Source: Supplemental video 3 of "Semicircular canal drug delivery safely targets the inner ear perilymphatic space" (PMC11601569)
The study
The authors inject fluids into the inner ear of living, anaesthetised adult mice (4-8 weeks, C57BL/6 or CBA) through a fine tube sealed into a small hole in the posterior semicircular canal. They test hearing, balance and where the injected material goes.

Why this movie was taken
To follow injected material directly. It is a time-lapse of optical coherence tomography (OCT, 1310 nm laser) cross-sections of the cochlea in a live mouse while a concentrated suspension of 50 nm gold nanoparticles is injected by hand through the canal. Grey level is back-scattered light: tissue and bone scatter, clear fluid looks dark, and the nanoparticles act as a bright contrast agent. The cochlea has three fluid chambers: scala vestibuli and scala tympani (perilymph) and scala media (endolymph), separated by Reissner's membrane and the basilar membrane. Single grey panel; no labels, clock or scale bar are visible in the frames seen, and the frame interval and the moment injection starts are not stated.

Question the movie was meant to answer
Does the signal inside the cochlear chambers change during the injection, and if so, in which of them?

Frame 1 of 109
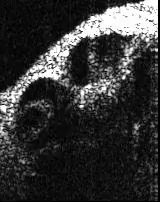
The cochlea is a coiled bony tube cut here in cross-section, with its otic capsule scattering strongly as the thick curved band and probably two turns lying beneath it. Within each turn, the stria vascularis maintains potassium-rich endolymph in scala media at a positive potential, which drives current through the hair cells. Reissner's membrane and the tight-junctioned epithelium lining scala media keep that fluid apart from the sodium-rich perilymph of scala vestibuli and scala tympani, which join at the apex through the helicotrema.

The injection tests which of these compartments a canal infusion reaches. The canal's perilymph is continuous with the vestibule and scala vestibuli, whereas its membranous duct holds endolymph, so the chamber that brightens would report the route taken, or a leak across a barrier.

The chambers look free of nanoparticles. OCT of the mouse apical turn can resolve both membranes (PMC8602199), and the upper turn fits that layout: a thin partition from bone to modiolus, probably Reissner's membrane, separates the darkest space, probably scala vestibuli, from scala media. Tissue on scala media's deep side already scatters, and a thicker bright band, probably organ of Corti and basilar membrane, bounds it medially, with a dark strip of probable scala tympani beyond. In the lower turn an arched membrane divides a dark scala vestibuli from a rounded scala media; deeper spaces there are dim and harder to read.

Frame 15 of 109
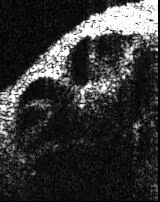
The cochlear fluids have not visibly changed: the dark chambers under the bone in both turns are still about as dark as at the start, so no detectable load of nanoparticles has reached this section. Either the injection has not begun, or the suspension is still in the canal and vestibule, or it is here at a concentration too low to scatter above background. The movie cannot yet separate these.

The soft partitions between chambers also hold their positions, with no sustained bulge to suggest that one compartment is being filled or pressurised more than its neighbour at this resolution. Their grain flickers and the partition in the upper turn briefly looks fainter before recovering. That is probably speckle, perhaps with slight movement from breathing or pulse in the live animal, and not particles arriving. The stretch therefore serves as a baseline: a real arrival should brighten a chamber and stay.

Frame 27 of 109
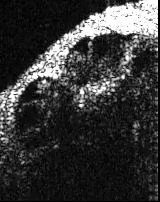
The nanoparticles have now reached the cochlea and are filling scala vestibuli in both turns. Scatter first rises at frame 22 in its deep part in the upper turn and beside the modiolus in the lower, is clear by frame 24, and persists. Scala vestibuli is the expected first cochlear stop: dye injected into this canal enters there, then passes through the helicotrema to scala tympani (PMC6833940).

The dark strip medial to the upper turn's basilar membrane, probably scala tympani, starts brightening by frames 22-24, deep part first, so perilymph on both sides of the cochlear duct is being loaded almost together. That would suit a turn close to the helicotrema. Scala media, between the thin Reissner's membrane and the thicker basilar membrane band, shows no gain.

A dark wedge of scala vestibuli remains against the bone in each turn, on the perilymph side of Reissner's membrane. It is probably clear perilymph not yet displaced or mixed.

Around frames 16-18, before the particles arrive, Reissner's membrane in both turns moves slightly toward scala vestibuli, by roughly a tenth of that chamber's width, while bone and the upper basilar membrane stay put. Fluid pressure could do this, but modiolar speckle changes too, so a small section shift is possible.

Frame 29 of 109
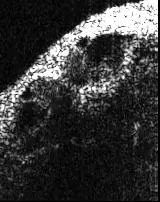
The particle-laden perilymph spreads further through scala vestibuli in both turns, while scala media stays dark across Reissner's membrane. From frame 28 the filling fluid takes on a fine, streaky grain, unlike the coarse speckle of bone. The bone pattern beside it hardly changes from frame 27 to 28, so the streaks probably come from suspended scatterers moving during each scan, which favours flowing suspension over displaced tissue. In the lower turn, Reissner's membrane is a clear arch between grainy perilymph and the dark, rounded scala media.

The upper turn's presumed scala tympani is filling too: its shallow part, nearly as dark as at baseline at frame 24, has roughly tripled in brightness by frame 29, catching up with its deep part. The tissue band between it and scala media does not brighten, so this is a separate compartment loading and not particles crossing scala media.

The clear wedge against the bone shrinks in both turns, as expected if loaded perilymph is displacing the last particle-free fluid in scala vestibuli. The upper Reissner's membrane is hard to follow in these two frames, and the bone's speckle changes at frame 29, so slight movement limits any reading of its position.

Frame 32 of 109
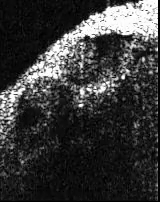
Loaded perilymph now takes the last clear corner of scala vestibuli. The wedge against the bone fills abruptly in both turns, from near baseline at frame 28 to as bright as the rest of the chamber by frame 31. The deep side filled some seven frames earlier, so the suspension reached the bony side last. Dense gold suspension could layer beneath lighter perilymph if the beam runs vertically, or flow could be slower against the wall; both are guesses.

Scala media does not share this gain. Its dark core holds its baseline level in each turn, and in the upper turn the border between it and loaded scala vestibuli lies close to where Reissner's membrane stood at the start. Nothing here requires a leak or a collapsed endolymph space. The partitions look blurred at frame 32, but the bone's speckle is redrawn at that step, so slight movement explains it.

The presumed scala tympani beyond the upper basilar membrane keeps its new scatter, about three times baseline, so both perilymph chambers of this turn now carry particles. In the lower turn, deeper spaces remain too dim to tell whether scala tympani has filled.

The fine streaks have given way to coarser speckle, perhaps because the suspension is moving more slowly between hand pushes.

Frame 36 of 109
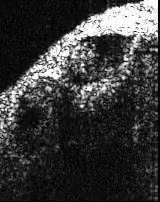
Scala vestibuli is still gaining particles while scala media keeps them out. In the upper turn the middle of scala vestibuli brightens by about a quarter from frame 33 to 34 and holds that through frame 36, so filling did not stop when the last clear wedge closed. The presumed scala tympani, medial to the basilar membrane band, stays at its raised level.

Scala media remains a sharply limited dark core against the outer bone in each turn, between Reissner's membrane and the basilar membrane. That position, beside the lateral wall where the stria vascularis lies, fits endolymph, and tight-junctioned epithelium would explain the exclusion. The grain on the upper core's deep side is no brighter than at the start of the movie, so it is probably tissue near the spiral limbus and organ of Corti, not loaded fluid. Progressive leakage into either core is not detectable.

The upper core's border sharpens in frames 33 and 36, so the blur at frame 32 was probably speckle or a slight section shift. The bone's speckle does change at frame 36, but the extra brightness in scala vestibuli had already appeared at frame 34.

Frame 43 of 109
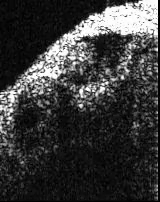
The particle distribution approaches a plateau, with scala vestibuli of the lower turn still gaining. Its grain between the bone and Reissner's membrane rises by about a fifth between frames 36 and 43, more than the earlier frame-to-frame flicker. The upper turn's scala vestibuli and the presumed scala tympani beyond the basilar membrane hold near their raised levels. Continued supply from the canal, or mixing within the chamber, could bring the late gain.

Scala media stays at its pre-injection darkness in both turns, with bright scala vestibuli beside it at the same depth, so light loss in the overlying bone is an unlikely cause. Faint grain flickers inside the upper core, mostly on its deep side where tissue already scattered before injection, without building up.

A core that survives this long between two loaded perilymph spaces fits endolymph behind a tight epithelial barrier better than a leaking one, although a small entry below OCT detection would not show. The boundaries show no sustained displacement, so there is no sign here of continuing compression of scala media. Hand injection may have slowed or paused, but the movie does not show this directly.

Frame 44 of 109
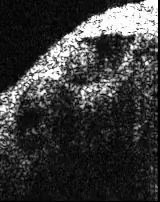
The particle distribution does not measurably change over this single step: perilymph stays grainy in scala vestibuli of both turns and in the presumed scala tympani of the upper turn, while scala media stays dark in each. The speckle is re-drawn everywhere, including in the otic capsule, where no particles should be moving, and the bone's inner margin looks slightly different. A small movement of the live animal, perhaps from breathing, would explain this, so the altered grain in the fluid cannot be read as new filling or flow.

The cores keep their darkness despite that shift, which makes it less likely that they are chance gaps in the speckle and supports real fluid spaces with few scatterers, as expected of endolymph. The upper turn also keeps a smaller dark pocket in the deep corner of scala vestibuli, beside the modiolar bone, in both frames. It lies on the perilymph side of Reissner's membrane, so it is probably a thinly loaded corner of that chamber or partly shaded by the bright suspension above it, and not a second protected compartment.

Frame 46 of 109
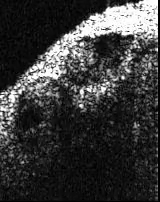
The particle-loaded perilymph and scala media keep their arrangement, so the cochlea still shows no sustained new filling of a compartment. Scala media stays dark through frame 46 in each turn, while scala vestibuli on one side and, in the upper turn, the presumed scala tympani on the other remain bright. Faint grain inside the upper core shifts without building up. This again fits endolymph that most particles do not enter because of its tight-junctioned epithelium.

The smaller dark pocket in the deep corner of the upper scala vestibuli behaves differently: faint grain breaks it up in frames 45 and 46, and at frame 46 it is roughly a third brighter than at frame 43. Particles may be mixing slowly into this corner, since no membrane is visible between it and the loaded fluid above, but a chance speckle gap closing would look the same over two frames. The modiolar bone bounding it on the deep side holds its position, so there is no sign that pressure is displacing the wall.

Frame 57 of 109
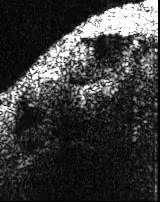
The particle-loaded perilymph and scala media hold their arrangement, so no further compartment fills. Scala vestibuli of both turns and the upper turn's presumed scala tympani stay at their raised levels from frame 46 to 57, while scala media keeps its pre-injection darkness. The shifting grain on the upper core's deep side is no brighter than before injection, so it is probably tissue beside the spiral limbus. Exclusion between two loaded perilymph spaces favours endolymph behind tight-junctioned epithelium.

The small pocket in the deep corner of scala vestibuli looks like a distinct dark crescent at frame 57, yet over this stretch it is on average about two fifths brighter than around frame 40. That is compatible with particles mixing slowly into the corner.

Frame 57 redraws the speckle in the otic capsule, so the animal or section probably moved slightly. The sharper crescent and the longer dark core in the lower turn, with a second dim space deeper to it, may reflect that shift rather than fluid clearing or scala media swelling.

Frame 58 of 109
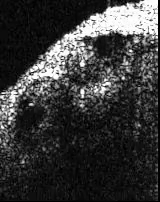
The nanoparticle distribution shows no measurable change over this step. In both turns scala media still excludes most of the scatter while scala vestibuli beside it stays grainy, as does the upper turn's presumed scala tympani. The speckle in the otic capsule is redrawn and the bone's outline shifts slightly; the bone's pattern at frame 58 closely matches frame 56, so the animal or section has moved back after a brief excursion, perhaps a breath. The patchier, somewhat dimmer grain in scala vestibuli therefore cannot be read as particles clearing from perilymph.

The lower core is compact and rounded again, and the dim space deeper to it is no longer distinct, which supports section shift over swelling of endolymph. The crescent in the deep corner of the upper scala vestibuli has also blurred into faint grain, so its sharpness at frame 57 depended on that shift too. Only scala media in each turn keeps its darkness through the movement, as expected of a space behind a real epithelial barrier.

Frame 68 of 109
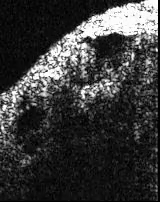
The particle-loaded perilymph and the dark scala media keep their arrangement, so the cochlea shows no leak or clearing over this stretch. In the upper turn scala media stays dark against the outer bone, between grainy scala vestibuli and the presumed scala tympani beyond the basilar membrane, while the tissue on its deep side scatters as it did before injection. The core's apparent width varies from frame to frame without a steady trend that would indicate swelling endolymph.

At frame 68 the lower turn again shows a longer dark region with a second dim space beyond it, much as at frame 57, while the speckle in the otic capsule is redrawn. That recurrence makes a reversible section shift, probably from breathing or other small movement, more likely than chance speckle. The second space may therefore be a real fluid pocket, possibly the lower turn's scala tympani, sampled intermittently. It shows no lasting gain in scatter, but it lies deep beneath loaded fluid, so the movie cannot tell whether particles have entered it. Stable exclusion from scala media favours an epithelial barrier around endolymph.

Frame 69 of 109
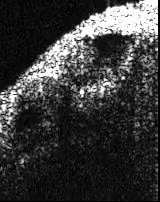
The nanoparticle distribution does not measurably change over this step. The upper turn's scala media keeps its darkness and its sharp border with grainy scala vestibuli, so the particles are still largely excluded from endolymph. Grain in that perilymph looks finer and slightly dimmer, but the speckle in the otic capsule is redrawn too, and at frame 69 the bone's pattern closely matches frame 67. The animal or section has returned after a one-frame movement, which explains this better than particles clearing from perilymph or flow resuming.

In the lower turn, scala media also stays dark, whereas the dim space deeper to it has again broken up into faint grain. Its loss in a single step, as after frame 57, fits intermittent sampling and is too abrupt and reversible to count as filling. The presumed scala tympani of the upper turn stays loaded, so the persistent core beside it is best explained as endolymph behind its epithelium.

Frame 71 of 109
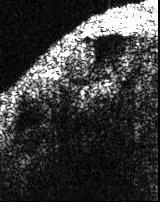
The nanoparticle distribution holds, and this step gives evidence that the grain in scala vestibuli is mobile fluid. From frame 69 to 70 the otic capsule and the modiolar bone deep to the upper turn keep much of their speckle, whereas the grain in scala vestibuli is redrawn, and so is the grain in the presumed scala tympani. Suspended particles would do this by drifting or by Brownian motion, so the change does not require renewed injection. The small deep pocket of scala vestibuli also darkens at frame 70 while the bone is steady, so section shift alone may not explain its flicker; it fills with grain again at frame 71.

At frame 71 the bone speckle changes too, so the brighter grain and crisper edge beside scala media probably reflect slight movement and not added particles. Scala media stays dark in both turns, and the bright band along the upper core's far side is the organ of Corti and basilar membrane, not particles spreading inward. Exclusion therefore continues, best explained by an epithelial barrier around endolymph.

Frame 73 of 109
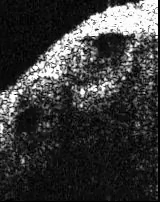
The particles remain excluded from scala media, and the perilymph shows no sustained filling or clearing. From frame 72 to 73 the otic capsule keeps much of its speckle, and bright spots in the modiolar bone deep to the upper turn persist from frame 71 through 73. This section is therefore fairly steady, yet the grain in scala vestibuli and in the presumed scala tympani is redrawn, repeating the contrast seen at frames 69-70. That again fits particles suspended in both perilymph spaces, shifting by drift or Brownian motion, though the dimming in scala vestibuli is no larger than earlier flicker.

A few faint specks appear inside the upper core at frame 73, far weaker than the loaded fluid, and the core's mean scatter stays at its pre-injection level. They could be sparse scatterers or noise, and one frame cannot establish a leak. The core's outline holds, and the lower core looks more compact without a lasting change in size, so neither scala media is visibly being compressed.

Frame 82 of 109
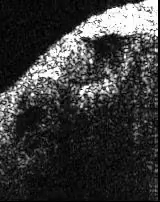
The nanoparticle distribution stays near its plateau, and this stretch is a cleaner test of that because the section barely moves. From frame 73 to 81 the otic capsule and a bright spot in the modiolar bone deep to the upper turn keep much of their pattern, while the grain in scala vestibuli and the presumed scala tympani is repeatedly redrawn without a lasting gain in most of either chamber. That strengthens the case for particles suspended in perilymph and moving by drift or Brownian motion.

The deep corner of scala vestibuli beside the modiolus is an exception. It flickers strongly but averages about a third brighter than in frames 55-64, so particles are probably still mixing or settling into it.

The faint specks inside the upper scala media did not accumulate. Grain crowds its edge around frame 79 and recedes by frame 81, so a progressive leak remains unlikely.

At frame 82 the bone speckle and deep landmark change, the grain turns finer, and the lower turn's second dim space reappears, as at frames 57 and 68. Another brief movement probably explains this, and not fluid clearing.

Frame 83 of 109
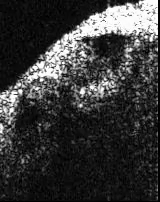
The nanoparticle distribution does not measurably change over this step: perilymph stays grainy in scala vestibuli of both turns and in the upper turn's presumed scala tympani, and scala media in each turn still keeps most of the scatter out. What changes fits the animal or section moving back after the excursion at frame 82. The bone's pattern at frame 83 closely matches frame 81, a compact bright spot is again distinct in the modiolar bone deep to the upper turn, and the lower turn's second dim space has broken up into faint grain. The dimmer, patchier grain in scala vestibuli therefore cannot be read as particles clearing.

The deep corner of the upper scala vestibuli also changes in this step. It does so together with the bone, so the step tells us little about mixing there. The upper scala media keeps its dark interior, and the tissue on its deep side scatters no more strongly than before. A barrier around endolymph remains the favoured explanation.

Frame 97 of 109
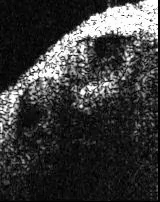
The nanoparticle distribution stays near its plateau, with no new compartment filling, leak or washout. The section is fairly steady, since two bright spots in the modiolar bone deep to the upper turn stay recognisable from frame 83 through 97, so the persistence of the upper scala media means more here than during the earlier shifts. It stays dark against the bone and looks compact and sharply bordered in frames 92 and 97. Grain in scala vestibuli on one side and in the presumed scala tympani beyond the basilar membrane is redrawn from frame to frame, as suspended particles would be, while scala media hardly varies. The lower scala media also persists, and its changes in outline show no trend.

A plateau does not show that injection has stopped: perilymph already carrying the suspension would look the same while more flowed through, so my suggestion of a pause at frame 43 remains a guess. Lasting exclusion between two loaded perilymph spaces fits endolymph behind tight-junctioned epithelium, although a small entry below OCT detection would not show.

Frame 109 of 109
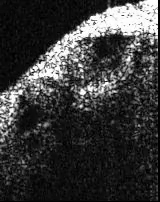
The cochlea ends the movie near its plateau: suspension-loaded perilymph stays grainy in scala vestibuli of both turns and in the upper turn's presumed scala tympani, and scala media still excludes most particles. The section is mostly steady, apart from one brief shift at frame 100 when the bone's speckle is redrawn, so scala media's lasting darkness is unlikely to come from movement. The shallow part of scala tympani ends about a sixth dimmer than at mid-movie, which could be slow settling, dilution or a slight section change. The deep corner of the upper scala vestibuli ends about twice as bright as just after filling, so particles probably went on mixing or settling into it.

Overall, scatter rose in frames 22-34, with the lower scala vestibuli still gaining until the mid-40s, and then changed little in most of the perilymph, while scala media never left its starting level. Canal infusion therefore reached perilymph on both sides of the cochlear duct, and tight-junctioned epithelium probably kept particles out of endolymph. The same kind of gold infusion filled scala vestibuli and scala tympani in another OCT study (PMC11720183). The lower turn's scala tympani is too deep and dim to judge.

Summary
The mouse cochlea separates potassium-rich endolymph in scala media from sodium-rich perilymph in scala vestibuli and scala tympani. Tight-junctioned epithelia maintain that separation, which supports the driving force for hair-cell currents. Canal perilymph connects through the vestibule to scala vestibuli, and scala vestibuli to scala tympani at the helicotrema, so injected particles can travel this way.

From frame 1 to 21 the cochlear spaces showed no sustained gain in scatter. Nanoparticles became detectable at frames 22-24 in the deep part of scala vestibuli in both turns and, almost together, in the upper turn's presumed scala tympani. Scala vestibuli filled from its deep side to a last clear wedge against the bone, which closed abruptly at frames 29-31. The upper scala vestibuli brightened again at frame 34, and the lower one until the mid-40s. The pattern then stayed near a plateau to frame 109, apart from a slow gain in one deep corner and a slight late dimming in shallow scala tympani. Scala media remained at its starting darkness in both turns throughout. The frame interval is unknown, so I cannot give rates.

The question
The signal inside the cochlear chambers changes during the injection, in the perilymph and not detectably in the endolymph. In display grey levels (0-255), the middle of the upper scala vestibuli rose from about 17 to 150 and its last wedge from 14 to 150. Scala vestibuli of the lower turn rose from about 13-17 to 85-120. Shallow scala tympani of the upper turn rose from about 20 to 90. Scala media stayed at about 27-29 in the upper turn and 16-18 in the lower. Chambers are identified from layout: the thin Reissner's membrane, the thicker basilar membrane band and scala media against the outer wall, without labels. I am confident about scala vestibuli and scala media, and fairly confident about scala tympani, which lies near the image edge. False signal from multiple scattering is unlikely there, because the space has a sharp edge, lies under tissue and not under loaded fluid, and has continually redrawn grain like scala vestibuli. In another OCT study, gold infused through the same canal filled scala vestibuli and scala tympani (PMC11720183). The lower turn's scala tympani cannot be judged, and a small entry into endolymph below OCT detection cannot be excluded.

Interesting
1. Fluid near the bone filled last in scala vestibuli (frames 29-31), and shallow scala tympani also lagged its deep part. I am confident of the order and unsure of the cause; dense suspension layering under lighter perilymph, or slow flow at the wall, are guesses. The deep corner of the upper scala vestibuli then went on brightening, from about 29 to 64, which would suit settling or slow mixing. Pump-controlled injection with the animal tilted, and faster volumetric OCT, would test it.

2. Reissner's membrane moved slightly toward scala vestibuli in both turns at about frames 16-18, some five frames before particles appeared, by roughly a tenth of the chamber's width. Once perilymph was loaded, the upper border lay close to its starting place. Pressure from the start of injection is one explanation, but modiolar speckle changed too, so a section shift is possible; my confidence in a pressure effect is low. Volumetric OCT with a time-stamped injection would separate them.

3. Grain in scala vestibuli and scala tympani was redrawn while bone kept much of its speckle (frames 69-70, 72-73 and 73-81). Particles probably remain mobile in perilymph, by drift or Brownian motion; I am confident of mobility only. Speckle-decorrelation or Doppler OCT during and after injection, with a post-mortem control, could separate them.

